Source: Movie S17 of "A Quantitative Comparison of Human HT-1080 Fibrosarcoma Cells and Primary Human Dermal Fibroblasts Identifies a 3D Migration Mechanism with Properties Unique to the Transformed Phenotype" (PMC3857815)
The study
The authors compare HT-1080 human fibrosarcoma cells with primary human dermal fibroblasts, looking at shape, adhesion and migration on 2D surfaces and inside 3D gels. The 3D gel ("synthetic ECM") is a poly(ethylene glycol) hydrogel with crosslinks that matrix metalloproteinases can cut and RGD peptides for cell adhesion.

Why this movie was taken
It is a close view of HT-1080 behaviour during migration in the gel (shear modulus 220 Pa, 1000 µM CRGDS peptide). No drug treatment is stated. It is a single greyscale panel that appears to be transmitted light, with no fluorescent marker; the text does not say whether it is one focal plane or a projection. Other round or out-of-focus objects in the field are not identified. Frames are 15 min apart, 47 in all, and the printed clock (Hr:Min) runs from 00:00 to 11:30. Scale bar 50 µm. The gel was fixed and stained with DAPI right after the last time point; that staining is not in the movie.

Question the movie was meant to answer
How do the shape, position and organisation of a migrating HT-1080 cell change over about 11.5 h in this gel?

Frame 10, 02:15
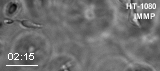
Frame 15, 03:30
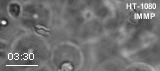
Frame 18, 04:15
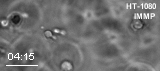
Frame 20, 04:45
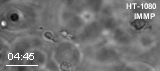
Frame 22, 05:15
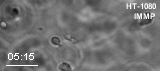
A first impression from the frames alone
A migrating cell splits lengthwise into two bodies without mitotic rounding. Frames: two parallel prongs appear by 02:30-02:45, the groove between them runs through most of the body by 03:30, the lobes slide past one another by 04:00, and two separated units are visible by 04:15. No spherical stage or transverse furrow is visible. Inference: two fronts that both keep their grip pull cytoplasm apart until the rear parts. The split runs along the migration axis, unlike tail shedding or cytokinesis. The label (probably 'independent motile microplast') fits fragmentation. What cuts the last bridge is unexplained.

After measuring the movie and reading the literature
Crawling tumour cell splits off a nucleus-free half
One crawling human tumour cell in a gel forks at its front, splits lengthwise without first rounding up to divide, and becomes two crawling pieces; the authors had already reported this same cell, and their DNA stain shows a nucleus in only one piece.

What cannot be tested comes first. The movie has no label for force, adhesion or membrane, so why the cell splits, and what cuts the last bridge, stays open. Whether a piece has a nucleus rests on the authors' one end-point image.

The observation itself holds, for one event in one cell. From 01:45 to 02:15 the cell is a single spindle. A second band then appears at the front (02:30-03:15) while the rear stays single, and by 03:30 two bands run along most of the body; this survives shifting the measuring line in 27 ways. Two outlines are apart by 04:15-04:30 and end about 118 µm from each other.

Some measurements went against a simple story. The two-band score is also raised in several of the first seven frames, because the cell was already broad and forked at 00:00; that fork then closed. A repeat tracker lost the leading piece, so speeds are rough. Areas depend on the threshold.

No rounding precedes the split. The one HT-1080 mitosis I checked in the same gel does round and furrow (S3; Fig S9F). In Fig S11E, DAPI marks the rear piece and not the leading one. Together these favour fragmentation over cytokinesis or two neighbouring cells.

The first reader's label is therefore right, and the cause is only a proposal. Apparent splitting rises with RGD density in Fig S11G, which fits strong grip at two fronts, though most counted events lacked a nuclear check. Forking is not enough: of five forked HT-1080 cells seen close up, two split (S17; S18 in collagen), one reabsorbed its lobe (S19) and two S3 daughters closed their forks. These movies were picked by the authors, so this is not a rate. One forked fibroblast stayed whole in a short clip (S2), too little to call the event tumour-specific.

Novelty is essentially nil. The source text, the Movie S17 legend and Fig S11E report this same cell as an independent motile microplast, and 'without rounding' is the authors' own scoring rule. Competing fronts rupturing a cell into motile pieces were later shown in perturbed dendritic cells (PMC7265309). What is left, a tail thread lost by 03:15 before fission finished, is an order of events in one cell, and the fork began before the thread broke.

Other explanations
Two cells side by side from the start: about 3%. For: prongs at 00:00 and a non-zero two-band score in frames 1-7. Against: a single band at frames 8-10 and one nucleus between the units.
Ordinary cytokinesis: about 2%. For: units of comparable size. Against: no sphere or furrow, unlike S3; one nucleus.
Abnormal division with both units nucleated: about 1-2%. For: the anucleate evidence is one small panel, and a nucleus outside its focal plane is not fully excluded. Against: the inset shows the unit's texture and no blue.
Thread still present after 04:15: possible for a short time, since a bridge lasted about an hour in S19; about 1% for the whole movie, given the final separation of about 118 µm.
Focus artefact: under 1%; brightness flips, but two outlines persist to frame 47.

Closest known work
Nearest, opened: PMC3857815, the source: same cell, event, name and nuclear test. Left as new: nothing about the split itself; only a rough timing of the groove.
Nearest independent, opened: PMC7265309: dendritic cells lacking microtubules or Lfc advance competing protrusions until they rupture into motile pieces (over 25% of Lfc-/- cells). Same: competing fronts, motile fragments. Differs: cell type, perturbation, published later (2020).
PMC13419584 (passages opened): motile anuclear neutrophil cytoplasts in lung; a different route (Ca2+, PAD).
PMC12341899 and PMC6841717 (abstract openings only): work on locomotion of enucleated cells.
Yount et al. 2007 (not found in the open collection; known only as the source cites it): glioma IMMPs in collagen.

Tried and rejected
Area conservation: rejected, contours depend on threshold and halo (frame 9 body 205 µm2 against 290 µm2 for both units at T=4; most vanish at T=6). Narrow-window tracking: failed on the leading unit. Intensity mask: merged cells with out-of-focus rings. Two-band score as proof of a single body from 00:00: fails in frames 1-7. Counting splits in S15: cells overlap in the projection, no count. Exact scission time: not readable at 15-min sampling.

